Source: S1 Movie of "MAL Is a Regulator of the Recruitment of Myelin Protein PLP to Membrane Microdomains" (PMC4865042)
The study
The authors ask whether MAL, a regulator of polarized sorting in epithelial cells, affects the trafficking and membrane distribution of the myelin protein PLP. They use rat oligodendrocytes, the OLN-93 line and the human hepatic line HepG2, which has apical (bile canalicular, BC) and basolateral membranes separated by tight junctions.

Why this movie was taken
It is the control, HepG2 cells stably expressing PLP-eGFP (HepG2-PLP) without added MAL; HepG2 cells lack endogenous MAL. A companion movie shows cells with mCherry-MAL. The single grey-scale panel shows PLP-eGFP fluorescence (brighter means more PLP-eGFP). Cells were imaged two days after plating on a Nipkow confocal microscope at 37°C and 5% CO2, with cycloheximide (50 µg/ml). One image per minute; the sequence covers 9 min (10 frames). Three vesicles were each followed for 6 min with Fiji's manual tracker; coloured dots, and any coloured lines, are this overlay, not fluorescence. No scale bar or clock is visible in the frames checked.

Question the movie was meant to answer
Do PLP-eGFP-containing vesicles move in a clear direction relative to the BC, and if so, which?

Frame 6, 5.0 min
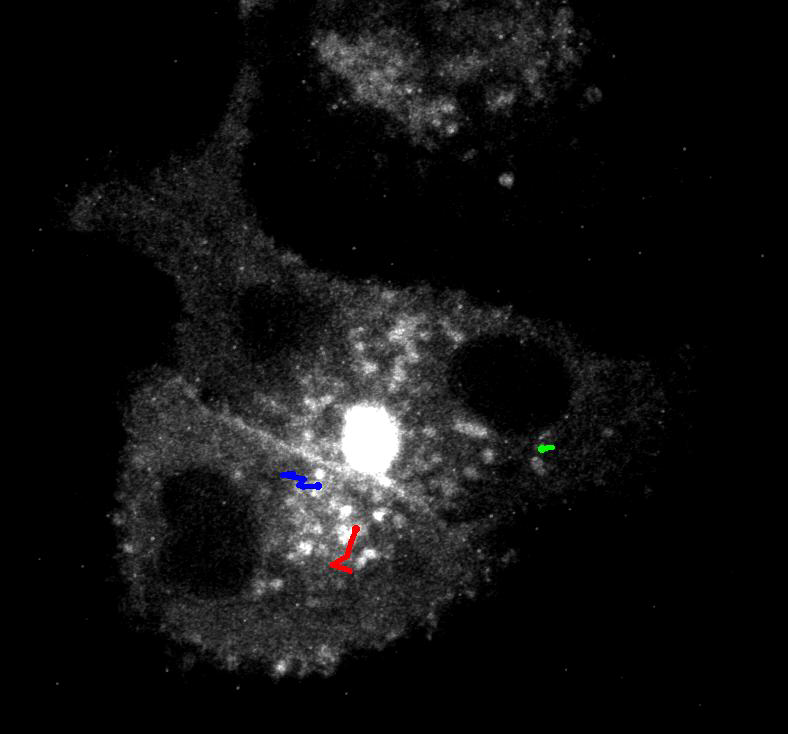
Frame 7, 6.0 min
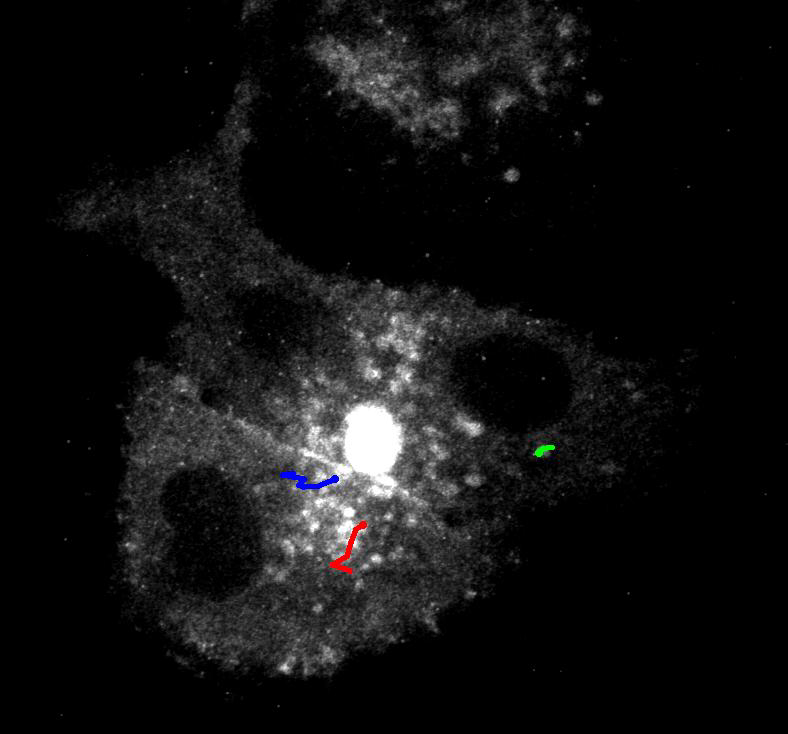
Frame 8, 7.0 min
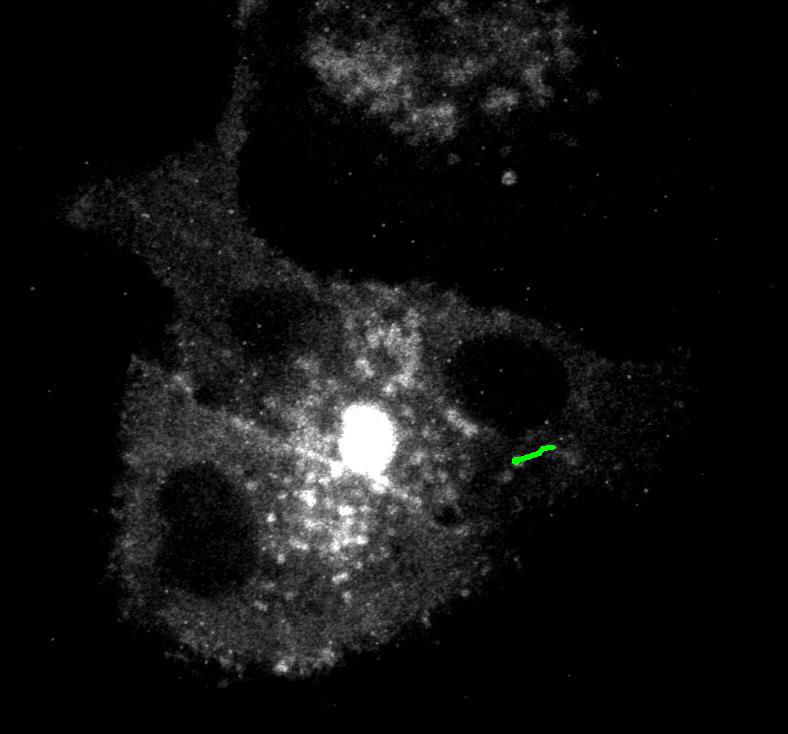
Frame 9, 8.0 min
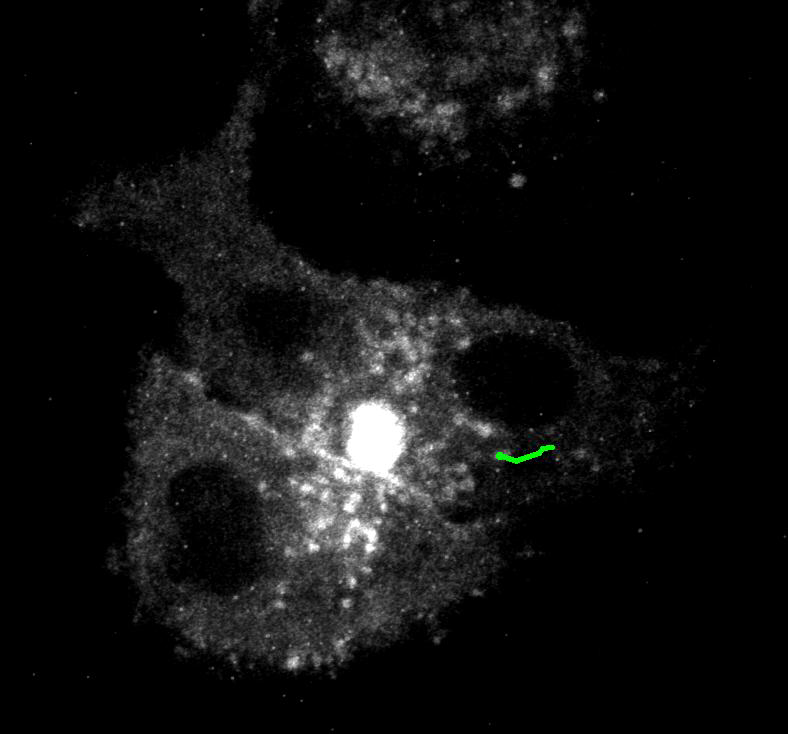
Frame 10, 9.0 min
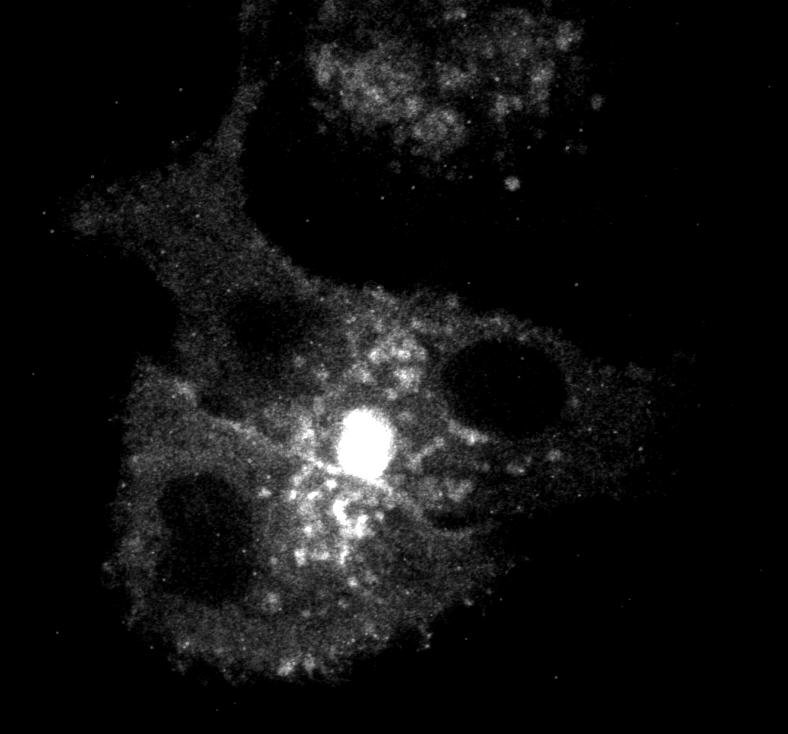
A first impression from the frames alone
A PLP-poor space appears along the lateral contact and lengthens into a rimmed slit. Seen: a faint dark area on the contact line becomes a small round hollow at 7 min, then a darker and longer slit edged by PLP signal at 8-9 min. It grows over a few minutes while the BC keeps roughly its size. Inference: the two membranes may be separating locally. A swelling vacuole, macropinosome or second small lumen would look similar. The PLP rim is not much brighter than the lateral membrane, which argues mildly against a mature apical lumen. Stress from cycloheximide or illumination, or a rising focal plane, are ordinary alternatives.

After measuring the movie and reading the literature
A dark slit opens between two liver cells
At one end of the border between two cultured liver cells, a dark slit a few micrometres long appears over about six minutes, most likely because the cells come apart locally there, although a small change in height or focus cannot be ruled out.

What cannot be tested comes first. The movie has one plane, one label and one event, so whether the dark space is outside the cells, and why it forms, is inferred. The event is one slit at one end of one contact; the only other movie (0 of 1) shows none but is dim.

The slit itself is real. Two HepG2 cells share a bright bile canaliculus and a straight contact. After registration, the profile across the right-hand end of the contact falls from 28 to 3.6 grey levels, its width grows from about 14 to 27 pixels, and its inner tip moves about 2 µm towards the canaliculus (scale inferred from Fig 5A). Only 1 of 5000 overlapping in-cell boxes falls as far, and none also has so steady a trend. Two of three alternative alignments give the same series; the third is unstable in frames 1-3 and 9. The decline starts near frame 4, slightly earlier than the first reader said.

Is it two membranes separating? That is the best guess, at about 50%. The slit lies along the contact, lengthens inward and becomes nearly as dark as the medium. Nuclear area, canaliculus area and texture do not change in step, so a global refocus is unlikely. Several measurements go against certainty. Cytoplasm beside the slit dims to 0.69-0.77 of its early value while other parts of the same cell brighten, and the slit and its neighbour share a trend (r=0.84), although not their frame-to-frame changes (r=0.07). A local tilt or height change therefore stays at about 30%. The outer mouth of the slit is dim but never empty, at 10-21 grey, so a link to the outside is not shown; a lower barrier in frames 9-10 only hints at one. I first read the sequence as an open notch being roofed over, and that did not survive this test. A vacuole or small second lumen remains possible at lower odds. The brighter rim does not favour a lumen, because other stretches of the cell show the same ratio.

The paper's relevant text, Fig 5A and the other HepG2 figure do not mention or mark a slit; S1 Fig is a blot. The nearest paper opened reviews spontaneous gaps at endothelial junctions and how they close. What is left as new is a single HepG2 example of probably ordinary contact remodelling, worth a low score. A z-stack with dextran in the medium would decide it.

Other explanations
1. Local height, tilt or focal change exposing an existing gap or thin margin: about 30%. For: patterned dimming near the slit and brightening elsewhere in the same cell; authors say vesicles leave the focal plane. Against: no matching change in nuclei, BC or texture; neighbour dimming is far smaller (0.69-0.77 against 0.19) and frame-to-frame changes are uncorrelated.
2. Vacuole or macropinosome beside the contact: about 10%. For: closed, round hollow in frames 7-8, and no proven link to the outside. Against: it becomes a slit along the contact and its outer barrier falls in frames 9-10.
3. Small second lumen or fluid-filled pocket in the contact: about 7%. For: enclosed appearance in frames 5-8. Against: rim far dimmer than the BC and not specific; position at the outer end of the contact.
4. Overlay, drift, compression or noise: about 3%. Against: no coloured track in the slit, placebo 1 of 5000, 2 of 3 alternative alignments agree.

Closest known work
Nearest: PMC7815704 (passages opened), a review stating that junction-associated lamellipodia close spontaneously appearing gaps in endothelium. Same: gaps appear spontaneously at cell contacts. Differs: endothelium, VE-cadherin, and closure.
PMC10656516 (passages opened): hydraulic microlumens in adhered vesicles. Differs: osmotic shock, starts away from the edge.
PMC9930133 (passages opened): pressure on existing bile canaliculi; not the lateral edge.
PMC8637150 (passages opened): HepG2 lumen formation near the centre of contacts; here the slit is at the outer end.
Left as new: only one example, in HepG2 with PLP-eGFP, of a slit appearing beside a canaliculus within minutes. No passage opened describes that, but only passages were read and the search was small.

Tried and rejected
- My own first reading, an open notch that is roofed over and reopens: rejected after fixed-point barriers and mouth intensity.
- Comparison without registration, and single-threshold area, which merges with the outside.
- Edge tracking at threshold 8: too noisy.
- Rim enrichment as a sign of a lumen: control stretches rise too.
- Alignment on the lower-left cell alone: unstable in frames 1-3 and 9.
- Dark patch at the left end of the contact: already present in frame 1, noisy, no steady growth.

